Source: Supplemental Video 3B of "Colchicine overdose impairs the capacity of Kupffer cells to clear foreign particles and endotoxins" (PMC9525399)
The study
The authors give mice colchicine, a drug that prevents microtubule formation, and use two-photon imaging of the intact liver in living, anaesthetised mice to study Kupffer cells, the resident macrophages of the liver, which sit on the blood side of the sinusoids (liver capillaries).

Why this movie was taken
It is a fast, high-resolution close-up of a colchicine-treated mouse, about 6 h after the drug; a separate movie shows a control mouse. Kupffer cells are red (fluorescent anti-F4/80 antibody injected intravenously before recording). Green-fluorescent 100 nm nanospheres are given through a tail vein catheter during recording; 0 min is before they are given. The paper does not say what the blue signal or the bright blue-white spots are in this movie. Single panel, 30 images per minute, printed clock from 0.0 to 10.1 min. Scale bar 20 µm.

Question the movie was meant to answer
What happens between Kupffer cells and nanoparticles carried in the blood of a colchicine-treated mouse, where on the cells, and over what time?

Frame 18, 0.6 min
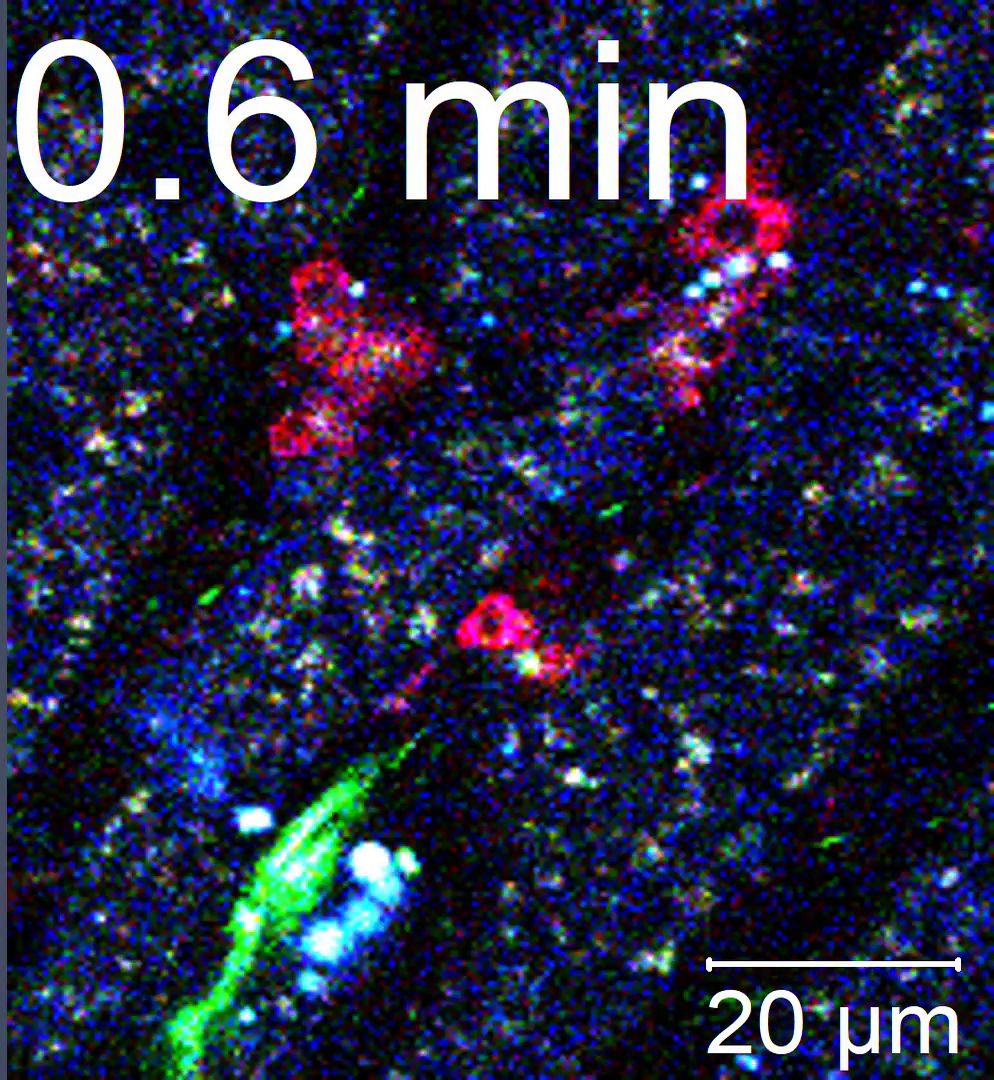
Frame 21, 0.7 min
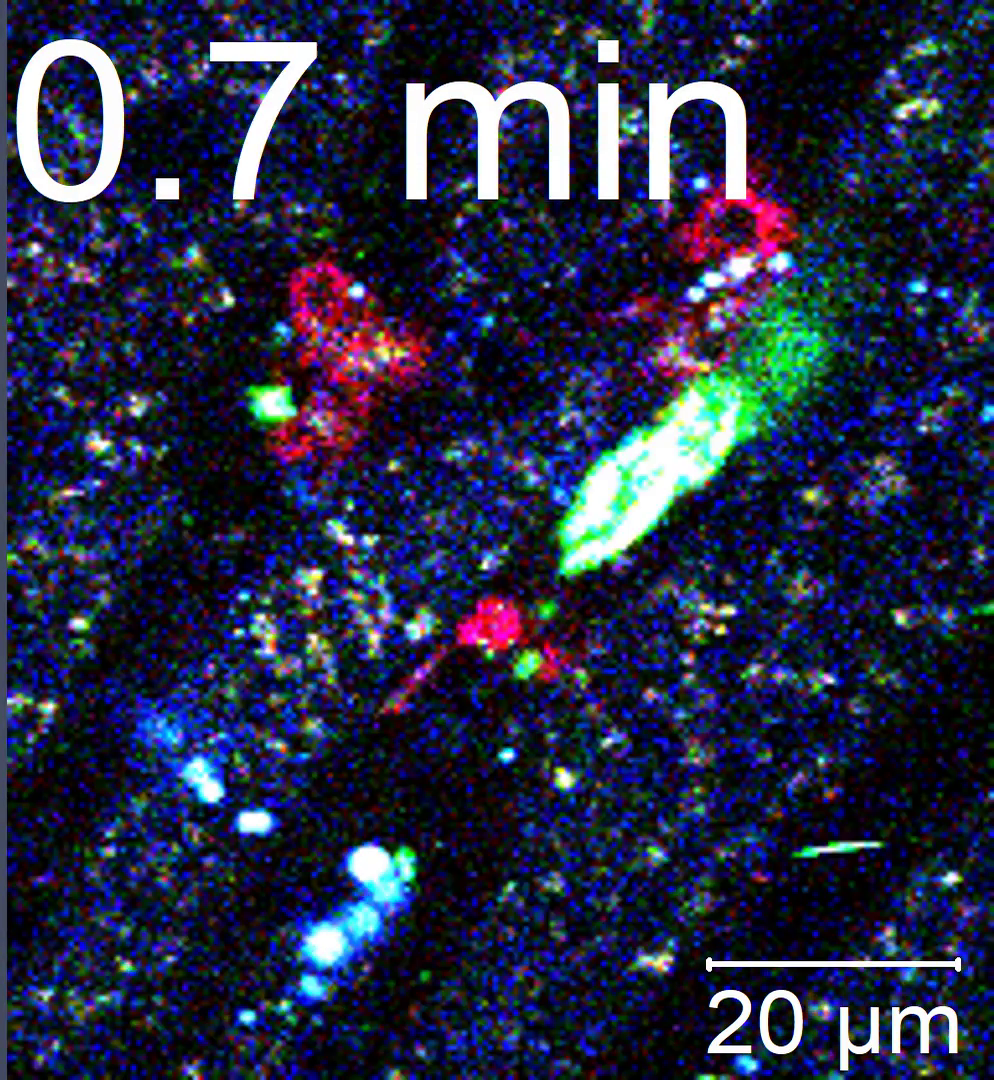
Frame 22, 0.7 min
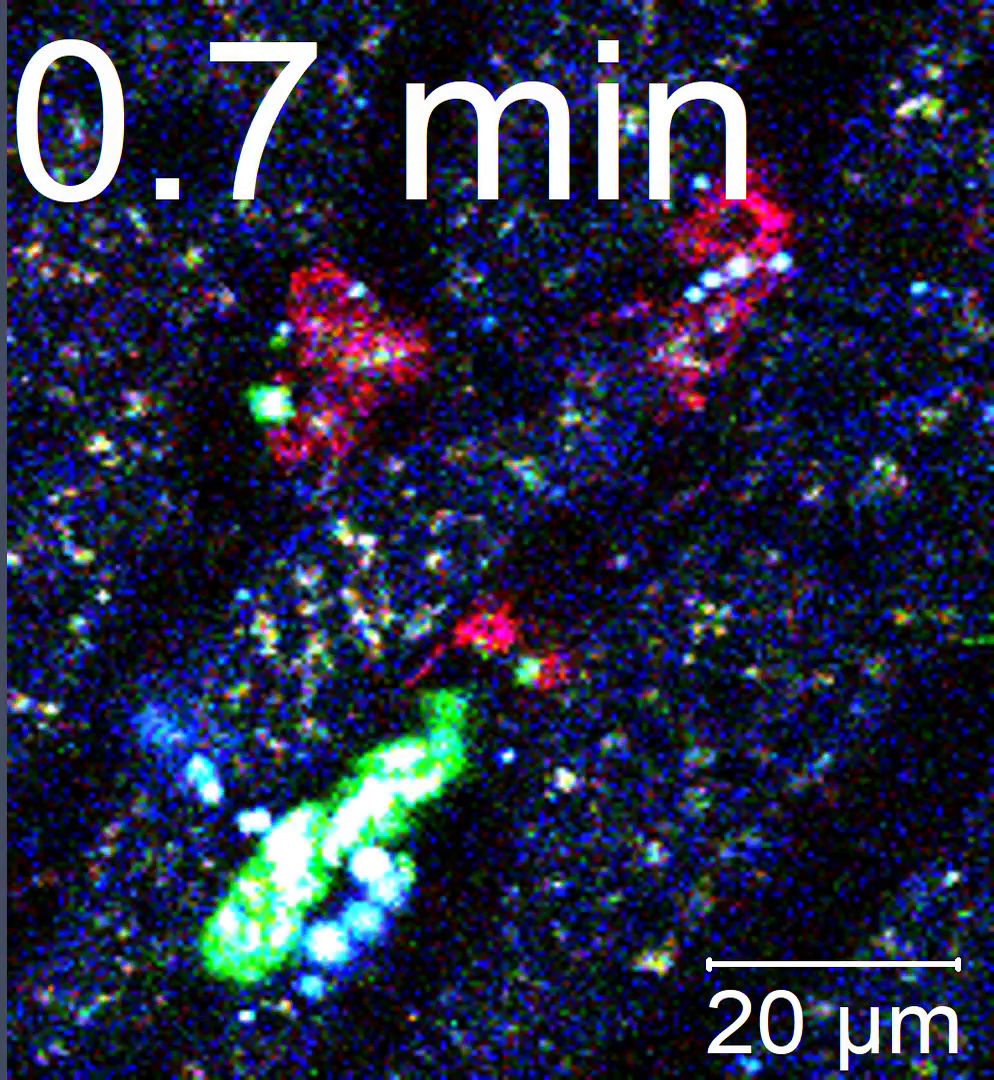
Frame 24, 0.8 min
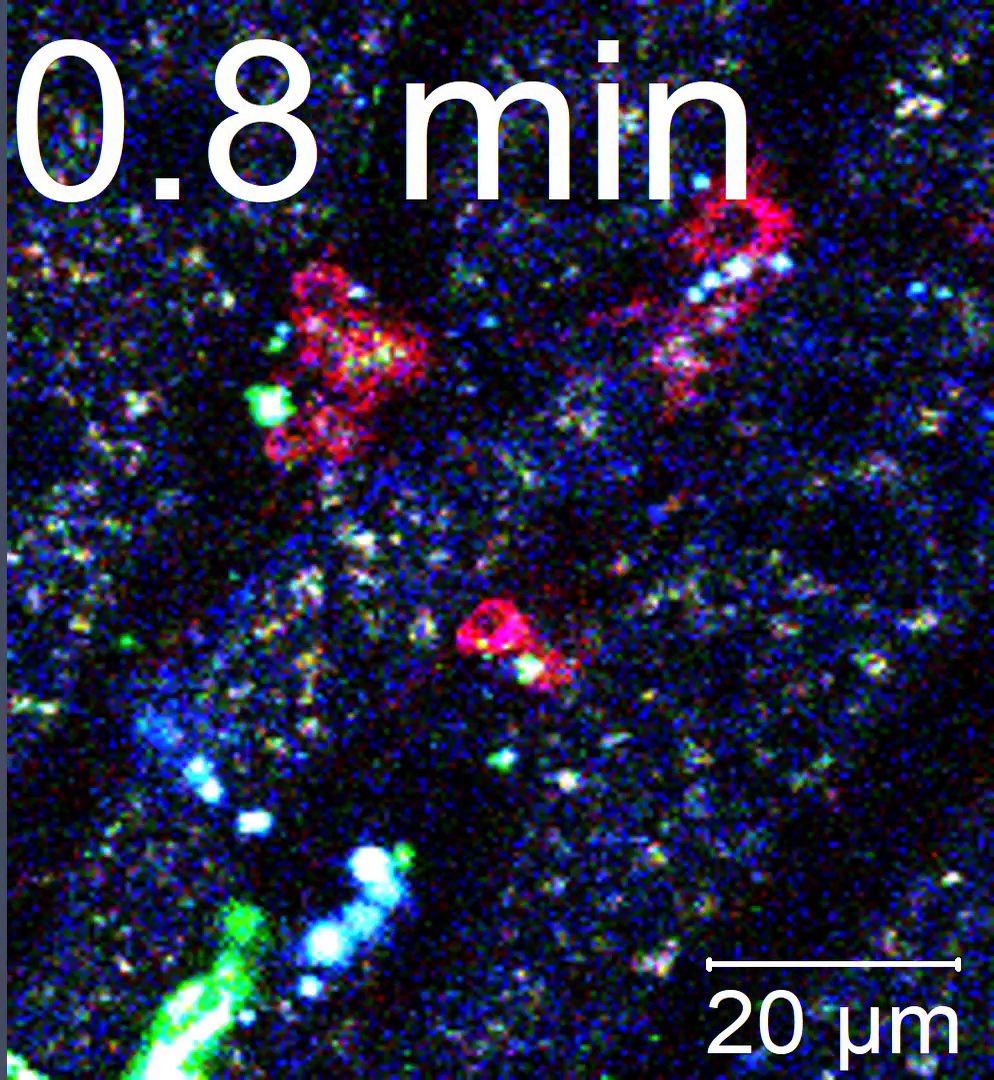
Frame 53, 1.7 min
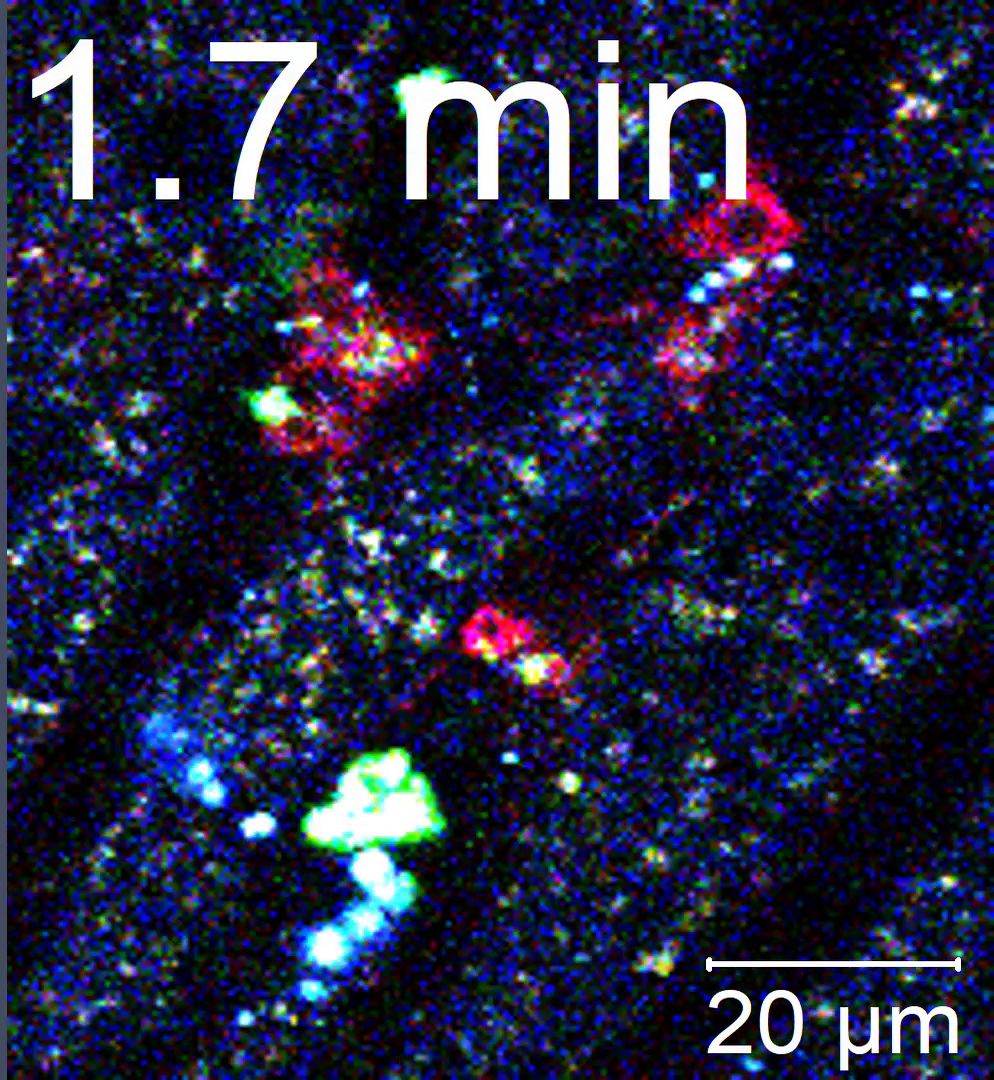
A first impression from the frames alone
A trapped nanosphere spot makes a slow round trip along the droplet chain, with the return leg against the blood flow. The notes treat this spot as held in place until 10.0 min, but its position changes in the frames. At 0.6–1.1 min it sits beside the first droplet, by about 1.7–3.4 min beside the second, and by 4.3–5.5 min beside the third, about 5 µm away. It is back near the second droplet at 5.8–7.0 min and beside the first from 7.2 to 9.8 min. Large masses in this channel move from the first droplet toward the last, so the return runs upstream and passive dragging does not explain it. Focus alone does not fit well: the chain is sharp at 4.6 min with the spot low and sharp again at 8.1 min with the spot high. Inference: the spheres may ride on an unlabelled moving surface, such as endothelium, a crawling leukocyte, a platelet or F4/80-poor macrophage membrane. Because the mouse had colchicine, slow movement in both directions would point to actin, membrane flow or tissue sliding more than microtubule motors. Two or more spots at different depths, appearing in turn, remain the main alternative. At 10.1 min a similar spot is on the other side of the chain, which fits release but could be a different spot.

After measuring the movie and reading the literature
A stuck nanoparticle clump creeps down and back
In one movie of one colchicine-treated mouse liver, a small clump of injected nanoparticles, away from any visible Kupffer cell, shifted about 5 micrometres along a row of nearly fixed droplets and back over ten minutes; what held it, and which way the blood was flowing on its return, cannot be seen.

Flow during the return, the nature of the support and repetition could not be tested. What follows is one spot in one movie of one mouse.

After colchicine, Kupffer cells in this movie mostly let nanosphere aggregates pass. One small aggregate stays for almost the whole recording where no F4/80 is visible, against a chain of blue-white droplets, probably vitamin A stores of a stellate cell (inference). The first reader said that it travels along the chain and back. It does.

With frames aligned on the first droplet, a kymograph gives one track. The spot goes from 2.95 to 5.5 µm, returns briefly to 4.0, reaches 8.1 by 4.7 min, holds for a minute with 0.2 µm scatter, steps back to 2.3 and ends at 0.7 µm. The biggest step, over 2 µm, takes seconds at frames 172-173. In five frames checked the chain was rigid to about 0.65 µm. The track is faint at frames 120-140, so identity between the outward and return legs is inferred.

Controls are mixed. A nanosphere spot on the small Kupffer cell stayed within about 1 µm of the same landmark, but one on the large Kupffer cell ranged about 5 µm. Local movement is thus not special to this spot.

Focus was the obvious artefact. It changes sharply near frames 141 and 221, with small spot shifts, and background matching predicts position partly (rho 0.65, confounded by time). But position is unrelated to chain sharpness, the largest step comes when the plane is quiet, and blocks as well matched as two parts of one plateau differ by 2.4 µm. Focus does not explain the return.

"Against the blood flow" is not established. Masses run to the lower left only until 3.1 min; one at 3.3-3.4 min loiters near the first droplet, and no large mass passes later. A faint spot upstream seems to shift upstream as ours jumps. Flow may have been weak, stopped or reversed.

An unlabelled crawling cell or process is my leading guess, not shown. Liver iNKT cells patrol without directional bias and monocytes patrol with or against flow, though net motion here is slower. An aggregate swinging in wavering flow is the chief rival. Actin, microtubules and any colchicine effect are untested; the control movie has no fair counterpart.

The passages read report only passage and transient Kupffer sticking; Fig. 6 includes the chain but neither marks nor resolves this motion. It is a real, apparently unreported single event of modest interest.

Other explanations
1) Passive drift or swing of a tethered aggregate in slow, stopped or reversed flow (about 30%, inference). For: transits to the lower left are seen only to frame 94; a mass at frames 100-104 loiters near D1 about 8-10 s; no large mass passes this channel later, so flow during the return is unmeasured. A faint intermittent spot upstream shifts about 6 µm upstream at frames 162-173, when the largest return step occurs; its identity is uncertain. Against: the plateaus.
2) Focus sliding along an oblique strand, or separate spots at different depths (about 15%). For: the plane changes abruptly at frame 141 (99th percentile) and 221 (96th), each with a small spot shift (0.4-0.5 µm); background-matched frames predict position with rho 0.65, median error 1.06 µm against a spread of 1.58, although both also vary slowly with time; step size vs background change rho 0.12, p=0.05. Against: position vs chain focus index rho -0.07; the frame 172-173 step falls at the 18th-33rd percentile of plane change; blocks 150-160 and 177-195 match about as well (0.833) as two blocks within one plateau (145-160 and 164-171, 0.842), yet differ by 2.4 µm; blocks 177-195 and 240-250 match at 0.837 and differ by 3.3 µm.
3) Local tissue or wall sliding (about 10%). For: the large Kupffer cell's spot moved about 5 µm relative to D1. Against: the adjacent droplets and small Kupffer cell spot do not share the motion.

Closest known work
Nearest opened: PMC7527534 (review): iNKT cells crawl in liver sinusoids with no directional bias; sinusoidal endothelium also clears small particles. What is left as new: one nanosphere aggregate seen to shift both ways on an unidentified support. PMC9525399 (source, opened in passages): transient sticking to Kupffer cells only. PMC5742122 (review, opened in passages): monocytes patrol with or against flow, hairpins and loops, about 9-17 µm/min in microvessels; here net motion is slower and no cell is seen. PMC8485030 (review, opened in passages): crawling not dependent on flow direction in microvessels, confined slow modes; liver NKT cells 16.5 µm/min. Not opened: PMC1073691 (NKT patrolling, unavailable); PMC10503216 (neutrophils against flow) and PMC3932198 (vitamin A autofluorescence of stellate droplets), search openings only.

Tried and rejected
Single-frame green-minus-blue peak picking was unreliable over bright droplets and was replaced by the aligned kymograph. Automatic tracking of all green blobs was swamped by autofluorescent granules and whole-field drift, so it is not evidence either way. The large Kupffer cell's top spot was lost by the tracker at once (a jump of about 6 µm); its lower spot was tracked but ranged about 5 µm and is reported as adverse. Fixed spots switching on and off: not supported by the kymograph, but not excluded across frames 120-140. Movement against flow: dropped, because flow was not measurable during the return.

